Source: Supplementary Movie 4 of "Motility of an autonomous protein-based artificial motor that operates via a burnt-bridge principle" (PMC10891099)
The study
The authors build the "Lawnmower", a 2.8 µm magnetic bead covered with the protein-cutting enzyme trypsin. It is designed to bind and cut peptides attached to a surface through an F127 polymer brush. They test how such beads behave on flat peptide-coated surfaces and in narrow channels. There are no cells; everything is in buffer.

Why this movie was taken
It is a close-up of one selected Lawnmower from a larger field of peptide channels (Supplementary Movie 2). The channels are 2.2 µm wide, narrower than the bead, and 0.5 µm deep, with polymer resist walls and a silicon dioxide floor carrying the peptide. Gravity holds the dense beads down. Images are brightfield, in reflected light, with no fluorescent marker. Single panel: the channel is the horizontal grey band, and beads are dark spots. Imaged at 1 frame per second and played at 50 frames per second; no clock is printed. Scale bar 15 µm.

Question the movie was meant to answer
How does the position of a trypsin-coated bead change over time in a peptide-coated channel?

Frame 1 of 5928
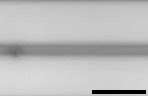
The moving part is a Lawnmower, a 2.8 µm magnetic bead carrying many trypsins, and its track is the peptide displayed through an F127 brush on the channel floor. Trypsin cuts after lysine or arginine, and each enzyme can both hold a peptide briefly as substrate and destroy it by cleavage. With many enzymes engaged at once, the bead should stay tethered while individual bonds turn over. Because cut peptide binds more weakly, thermal motion should be biased toward uncut substrate, a "burnt-bridge" ratchet with no motor stroke. The brush is there to limit nonspecific sticking.

The channel makes this nearly one-dimensional: a sphere this size resting across a 2.2 µm gap dips about 0.5 µm, just enough to reach the floor, while the walls and gravity resist sideways escape. The experiment asks whether the bead pauses, diffuses or advances persistently.

At the start, a single bead sits in the channel, its dark, blurred spot straddling the track about 4 µm from one end of the visible stretch, with roughly 35 µm of unoccupied channel on its other side. One frame cannot show whether it is bound or free, or whether nearby peptide has already been cut; brightfield does not reveal the peptide.

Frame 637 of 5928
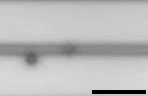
The Lawnmower makes a net advance of about 15 µm in 636 s, but it wanders back and forth rather than advancing steadily. It gains about 5 µm in the first 100 s, loses 3.6 µm over the next minute, then runs almost 6 µm forward in about 20 s. By 400 s it is about 15 µm ahead of its start, where it hovers with dips of up to 3 µm. Burnt-bridge bias could favour the net gain, yet each reversal carries the bead over ground it may already have cut. Net distance is weak evidence: a free bead could diffuse nearly as far in ten minutes, and across the wider field mobile beads on resist, off the peptide, creep the same way at roughly 15–20 nm/s.

A second bead hovers in the groove behind it from about 110 s, then wanders some 8 µm forward, with reversals, along track the leader has visited. At about 635 s it climbs out over the rim, sharper and darker, probably because it sits higher. The walls therefore do not confine every bead. If the leader had already cut the peptide there, the follower would be held less firmly, but that is a guess.

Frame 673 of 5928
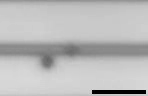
The two beads are behaving differently: the one beside the channel is loose, while the leader hovers near one place. The follower covers about 4.5 µm along the track in 36 s, in unequal bursts. It drifts slightly toward the channel, then swings back out over the resist, missing the groove. The largest move, roughly 2.5 µm in 6 s, is more than typical free diffusion near a surface, so a little flow may be adding to thermal motion. Peptide is carried on the channel floor, so this bead is probably not held by trypsin-peptide bonds.

The leader slips back about 1 µm, then recovers, with a net advance of about 0.5 µm, within its own jitter. Excursions that large argue against rigid sticking, and could reflect bonds letting go and re-forming. Its failure to keep pace suggests that the groove, bonds or both restrain it. The gap shrinks from about 10.5 to 6.5 µm.

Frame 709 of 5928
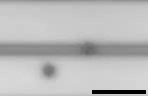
The Lawnmower leaves the stretch where it had been hovering, running about 4.6 µm along the track in the first 18 s and then holding within its jitter for the next 18 s. That is roughly 250 nm/s, much like its burst about eight minutes earlier, so its mobility comes in spurts. While hovering it may have cleaved most of the peptide within reach, lost tethers, and moved until enough trypsins caught uncut peptide ahead. A brief untethered diffusive run is the main alternative: this step is large for a free bead this close to a floor, but not impossible, and the forward direction of one step proves little.

The follower argues against a shared flow along the channel. While the leader runs, it gains under 1 µm along the track, overlaps the channel edge, then wanders to almost 6 µm from the axis. Brief contact with the groove's rim did not capture it, consistent with an unbound bead on resist. The gap widens to about 11 µm.

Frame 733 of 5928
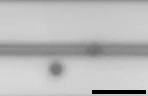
The Lawnmower keeps moving forward after its run, but more slowly, gaining about 1.8 µm in 24 s (roughly 75 nm/s). Most of that comes in the first 8 s, and it has nearly stopped by the end. This fits trypsins re-engaging uncut peptide ahead of the bead, with bonds still turning over. The distance is also about what a free bead this close to a floor would diffuse, so the step does not establish tethering or burnt-bridge bias.

The bead on the resist is the useful comparison. It barely moves for 8 s, gains about 2 µm along the track in the next 12 s, then pauses, staying more than 5 µm from the channel axis. A bead off the peptide track thus matches the leader's net advance, leaving their separation near 11 µm. Their bursts come at different times, which argues against steady flow carrying both, but the matching direction leaves slow drift more plausible than my last note allowed.

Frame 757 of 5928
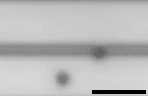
The Lawnmower holds its place along the track for about 16 s, shifting slightly toward one wall, then advances about 1.4 µm in the last 8 s. It ends roughly 0.7 µm off the channel axis, darker and sharper, much like the bead on resist. The likely reading is that it has begun to ride up over the rim, which at that offset would lift it nearly clear of the peptide floor. That would suggest few trypsin-peptide bonds remain, perhaps because the local substrate has been cut; thermal motion could then raise the bead against gravity. A focus change or a sideways shift within the groove could contribute, and the last advance is within free diffusion.

The bead on resist leaps about 2.8 µm diagonally outward in 4 s, then slows, ending about 8 µm from the axis. That burst is large for diffusion beside a surface, so local flow may help, yet the leader stays put meanwhile, still restrained by groove, bonds or both.

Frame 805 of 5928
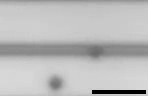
The Lawnmower settles back into its groove and then loses ground, so it is neither escaping nor locked to forward motion. Over about 24 s it recentres on the channel axis and fades while creeping forward nearly 1 µm. It then retreats about 1.9 µm in 16 s and pauses, again about 0.5 µm off axis and darker. My suggestion that it was leaving over the rim now looks too strong: reversible rocking, with gravity returning the bead toward the peptide floor, fits better. Backtracking over ground it may already have cut suggests weak tethering there; burnt-bridge bias makes such moves less likely, not impossible.

The bead on resist retreats about 2 µm over the same 16 s and pauses with it, although the two moved oppositely just before. The match is probably chance, since each step is within plausible diffusion and other mobile beads in the wider field move both ways in these seconds. Shared flow or stage drift is therefore unlikely, but that does not make the reversal enzymatic.

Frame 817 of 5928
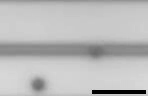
The Lawnmower holds its position along the track while the bead on resist is swept backward, so the two have uncoupled again. The leader stays within about 0.2 µm for 12 s, still slightly off the channel axis. A free bead near the floor would typically wander about 1 µm, so a few trypsin-peptide bonds are probably tethering it, with the groove hindering sideways escape. Nonspecific sticking or chance could also explain so short a pause.

The other bead retreats about 2.3 µm in 2 s while moving 1 µm outward, then another 2.5 µm over 10 s. The first jump is far beyond ordinary surface diffusion, so a local disturbance may have pushed it. Stage drift cannot explain this, because the leader did not move with it. A flow shared across the field is also unlikely, because other mobile beads move both ways at the same time. Their separation along the track widens from about 11 to 16 µm.

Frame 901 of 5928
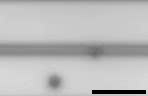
The Lawnmower is held in place, and this time chance is a poor explanation. Over 84 s it strays only about 0.4 µm along the track and ends within 0.3 µm of where it started, still in the groove. The groove alone is unlikely to be the restraint, because the same bead ran 4.6 µm in 18 s earlier. Several trypsin-peptide bonds, replaced as others break, probably hold it, although nonspecific sticking would look the same. Since it backed up to reach this spot, tethering here would mean its first pass left some peptide uncut.

The bead on resist serves as a free-bead comparison. It makes steps of about 1 µm per 14 s along the track, including one backward, and swings 1–2 µm sideways, as expected for diffusion near a surface. Its 4.6 µm net advance is somewhat large, so weak drift remains possible, but the burst that suggested local flow does not recur. The separation narrows to about 11 µm.

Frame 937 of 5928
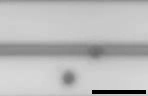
The Lawnmower remains held, extending its stop to roughly two minutes. Over these 36 s it stays within about 0.3 µm along the track, slightly off the channel axis, with no trend beyond jitter. If trypsins are holding it, new peptide bonds must form about as fast as others are cut or released. The longer this lasts without a step, the more seriously to take nonspecific sticking, since cleavage should eventually exhaust the peptide within reach.

The bead on resist moves forward about 3.9 µm in unequal steps: 1.3 µm in 6 s, almost none for 12 s, then faster again as it turns about 2 µm back toward the channel. Together with the previous interval, it has gained about 8.5 µm in two minutes, more than diffusion would typically give, so weak forward drift now looks more likely. The leader does not share it, so bonds, adhesion or the groove must resist. The same drift could have helped its earlier forward runs, weakening them as evidence for burnt-bridge bias.

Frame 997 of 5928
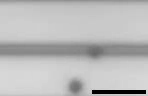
The Lawnmower stays held, stretching its stop to just over three minutes. It remains within about 0.3 µm along the track, slightly off the channel axis, with no creep in either direction. A free bead near a surface would typically wander about 4 µm over the whole stop, so something is binding it. If that is trypsin, either cleavage here is slow or enough uncut peptide lies within reach to replace lost bonds. Adhesion to the floor, or to the wall it sits toward, predicts the same arrest. Only a later departure could separate a long enzymatic dwell from permanent sticking, and even that would not exclude weak adhesion.

The bead on resist drifts back about 1 µm in 30 s, then advances about 3 µm in the next 30 s, ending 10 µm from the channel axis. Its net moves of roughly 2 µm along and outward fit free diffusion, in which a weak forward drift would be hidden over so short a time.

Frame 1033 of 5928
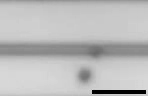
The Lawnmower is still held, so its stop now approaches four minutes. It shifts no more than about 0.4 µm along the track, with no lasting advance, and stays slightly off the channel axis. This neither strengthens trypsin tethering over nonspecific adhesion nor rules it out. If enzymes are responsible, replacement bonds are still forming as peptides are cut or released, and the bead has found no path to fresher substrate.

The bead on resist remains mobile. It first moves about 2 µm toward the channel with almost no progress along it, then jumps about 2.4 µm forward within 6 s, and pauses. It ends about 7 µm from the channel axis and only about 3 µm behind the leader along the track. That jump is again large for free diffusion beside a surface, so a brief local flow may have helped, but the pauses on either side argue against steady drift. The leader does not move with it, as expected if binding or the groove restrains it.

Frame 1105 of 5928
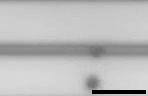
The Lawnmower stays held, so its stop now reaches about five minutes. It keeps within about 0.3 µm along the track, still slightly off the channel axis, with no net step. Whether trypsin-peptide bonds are being replaced or the bead has simply stuck remains unresolved. Trypsin tethering now requires either slow cleavage or a continuing supply of uncut peptide within the bead's small reach.

The bead on resist sharpens the comparison because this stretch looks like plain diffusion. It jumps about 1.7 µm forward and 1.9 µm outward in 12 s, backs up about 1.2 µm, recovers, pauses, then swings in and out again. Those steps imply roughly 0.05–0.07 µm²/s, about what a free bead beside a surface should show, so no flow is needed here. At that mobility, a free bead would typically wander 5–6 µm during the leader's stop. The free bead ends about 9 µm from the channel axis and only about 1 µm behind the leader along the track.

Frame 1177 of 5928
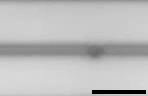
The Lawnmower remains held, stretching its stop to about six minutes. It keeps within about 0.2 µm either side of one place along the track, still slightly off the channel axis, so its small apparent backward shift is only jitter. At the mobility estimated earlier, a free bead would typically wander 6–7 µm in this time. Trypsin in solution usually cuts a good peptide substrate in seconds or less, so a purely enzymatic hold would need access through the brush to be slow or many peptides to take turns. Nonspecific adhesion becomes harder to dismiss, but is not shown.

The bead on resist moves about 1 µm forward, drawing level with the leader, then swings outward and leaves view sideways. The wider recording of the same field shows why: it drops into the next peptide channel, 15 µm away, dimming as it settles, and still shifts about 1 µm along that groove. Falling into a channel therefore does not stop a bead at once, and its passage leaves the leader unmoved. Its use as a bead on resist ends here.

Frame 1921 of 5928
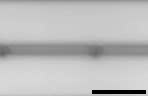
The Lawnmower is still held, so its stop now lasts about 18 minutes. At every sampled moment over these 12 minutes it lies within about 0.3 µm of the same place. A free bead at the mobility estimated earlier would typically wander about 11 µm during the whole stop. If trypsin made each bond last only seconds, nearby peptide should be running out, so slow cleavage or nonspecific adhesion looks increasingly likely. The leader sat about 0.7 µm nearer the axis while mobile, so its offset toward one wall probably belongs to the hold.

A second bead comes into view along the same groove and parks about 26 µm behind, then stays within about 0.2 µm for some seven minutes. It had been moving forward until then, and it stops where the earlier follower hovered, so some peptide there may already be cut. Two parked beads suggest that the arrest belongs to the channel rather than to one faulty bead. Yet the bead that dropped into the next channel keeps moving, back about 14 µm and then forward about 15 µm, so groove shape alone does not arrest every bead.

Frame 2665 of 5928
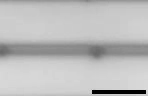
The Lawnmower is still held, so its stop now lasts about 31 minutes, long enough for a free bead at the earlier mobility to wander roughly 15 µm. At each sampled moment it lies within about 0.4 µm of one place, with no trend. Such small shifts probably bring little fresh peptide within reach of its trypsins, because only the lowest part of a sphere comes close enough to the floor. A purely enzymatic hold should therefore be weakening, yet the bead is no looser. Simple wedging is a poor alternative, because a bead in the next channel keeps moving and, in the study's separate bare-channel movie, no tracked particle parks for even two minutes. Peptide that is inaccessible or slowly cut, or adhesion to the coated floor, fits better.

The trailing bead also stays put, for about 19 minutes in total, and the gap remains about 26 µm. In the last two minutes another bead shows at the edge of view, level with the leader but in the channel on its other side, shifting a few micrometres along it. Arrest is thus long-lasting for both beads here, but not general to channels.

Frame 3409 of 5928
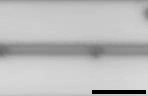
The Lawnmower remains held, stretching its stop to about 43 minutes, while the trailing bead has stayed put for about 32. Each lies within about 0.4 µm of its previous place at every sampled moment, leaving the gap near 26 µm. Exhaustion of nearby peptide should loosen a hold that depends only on active trypsin bonds, so adhesion to the coated floor, or inaccessible or slowly cut peptide, remains the likelier explanation.

The bead in the neighbouring channel provides the contrast. It moves about 20 µm forward along its own groove in ten minutes, more than diffusion would typically give, so weak drift or burnt-bridge bias may contribute. The wider recording shows it then climbing out onto the resist. It swings back into view about 10 µm from the leader's channel and 14 µm ahead of the leader, dark and sharp as expected for a bead sitting higher. Neither held bead follows, so the restraint is local, though this does not identify it as enzymatic.

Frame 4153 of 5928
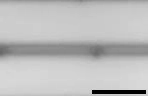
The Lawnmower is still held, so its stop now approaches 56 minutes. At every sampled moment it lies within about 0.5 µm of one place, with no trend. The trailing bead, held for about 44 minutes, also stays put. The leader's tiny reach should by now offer little uncut peptide if its trypsins are active, so adhesion to the coated floor stays a likely explanation, with inaccessible or slowly cut peptide not excluded.

The bead on resist moves about 10 µm backward in just over two minutes, then drops back into the neighbouring channel, 15 µm from the leader's axis, and fades as it settles. It stays in that groove for the rest of the interval, first wandering within about 4 µm, then retreating about 8 µm. Entering a groove therefore does not by itself stop a bead, and falling in or climbing out is reversible. The retreat also shows no steady forward ratchet in this bead.

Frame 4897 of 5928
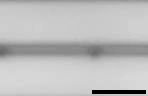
The Lawnmower is still held, its stop now about 68 minutes long, and the trailing bead has stayed put for about 57. Both lie within about 0.5 µm of their earlier places with no lasting trend, so the leader's slight backward offset does not show renewed stepping. That adds little to the choice between adhesion to the coated floor and very slow peptide turnover.

The more informative bead is the one in the neighbouring channel, 15 µm away. It advances roughly 13 µm in six minutes, passing level with the leader, then is no longer seen. The same channel geometry leaves it mobile, so local adhesion, bead differences or peptide state must explain why the leader is held. The advance is nearly twice a typical diffusive distance, but its earlier reversals do not favour a steady ratchet.

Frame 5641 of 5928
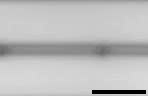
The Lawnmower is released after about 79 minutes in one place. It stays within about 0.5 µm of that place until about 100 s before the end of the interval, then moves 2 µm forward in 20 s, shifts nearer the channel axis, and stays mobile. It ranges about 1 µm between 10 s samples, reaches about 4 µm ahead of the hold, and ends 2 µm ahead. The trailing bead, held for about 69 minutes, does not move, so stage drift cannot explain the release.

The hold was not permanent. Very slow cleavage that finally removed enough tethers fits, as does weak adhesion letting go; nothing here reports which.

The forward direction is weak evidence for burnt-bridge bias, because a free bead could cover 2 µm within a minute. At its furthest the bead passes its earlier limit by about 2 µm, onto floor it had not visited in view, yet it comes back without stopping. Its wandering is close to that of its first minutes, so few bonds can be restraining it.

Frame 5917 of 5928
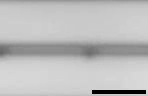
The Lawnmower stays mobile after its release. It wanders about 2 µm forward and back over the first two minutes, then falls about 4.6 µm in 30 s, and ends about 3.7 µm behind its last position. The trailing bead stays put, so the stage did not drift.

The retreat crosses the site of the 79-minute hold without being caught. The bead then hovers about half to one micrometre behind that site for nearly two minutes, touching it once, before slipping a little further back. That weakens a permanent wedge or sticky patch there; peptide finally cut away would explain it, as would a failed adhesion on the bead itself. Its steps over 10 s are about 0.9 µm, against 1.2 µm for the earlier free bead and about 1 µm in its own early wandering, so tethers or groove drag slow it only mildly.

Moving back over visited track does not favour burnt-bridge bias. The bead finishes about 21 µm ahead of its start, nearly all gained in the first 13 minutes. Overall, it alternates mobile and arrested phases, without proving that cleavage drives either.

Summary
A Lawnmower carries many trypsins that can briefly hold and then cut peptide on the channel floor. Cutting should weaken binding behind the bead and bias thermal motion toward uncut peptide, while gravity and the groove favour motion along one line.

The bead wandered to about 15 µm ahead of its start in the first 10.5 min, in forward bursts of 5–6 µm broken by reversals of 3–4 µm. It ran 4.6 µm in 18 s just before 12 min, reached roughly 24 µm from its start by about 13 min, then slipped back about 2 µm. It then stayed within about half a micrometre for about 79 min, at every sampled moment. At about 92 min it came free, ranged up to 4 µm forward (about 26 µm from its start), then backed up, finishing about 21 µm ahead.

A bead that climbed out of the channel stayed mobile on resist, then dropped into the next channel and kept moving. A second bead travelled along the leader's channel, parked by about 25 min, and stayed to the end. Cleavage could explain these phases, but was never seen directly.

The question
Partly answered. Position over time is clear: irregular net advance (frames 1–781), a small retreat (by 805), long arrest (about 805–5531), then release, wandering and backtracking (5541–5921). Frames 997 and 2665 show nearly the same position 28 min apart. Nearly all the net gain comes in the first 13 min, so motion is intermittent, not continuously directed. Times assume 1 s per frame; the wide-field Movie 2 shows the same events in half as many frames at the same stated rate, so every duration could be half as long.

The cause is not answered. The early advance is compatible with burnt-bridge bias, but beads on resist across the wide field also drift the same way, so drift plus diffusion could supply much of it. The arrest is unlikely to be simple wedging: tracked particles in the bare-channel Movie 5 never parked for even two minutes, whereas many did in peptide channels. Trypsin tethering and adhesion to the coated floor remain. One bead, without peptide readout or an inactive-enzyme control, cannot separate these.

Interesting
1. The long hold ended, and the bead later crossed the same site without being caught. Local peptide may finally have been cut away, or an adhesion failed. The release is clear; its cause is uncertain. Compare dwell times using inhibited trypsin and uncleavable peptide.

2. The second channel bead stayed parked for over an hour, slightly behind the leader's original position, while beads in neighbouring channels moved freely and even climbed in and out. Confidence in the arrest is high, in an enzymatic cause low. Image fluorescent peptide before and after passage, and pull parked beads magnetically to measure holding force.

3. The leader sat about 0.7 µm further off axis while held than while moving, before or after. Contact with one wall could help hold it, or a changed height could alter how many trypsins reach the floor. This is tentative, as focus may contribute. Track height holographically and vary channel width and depth.

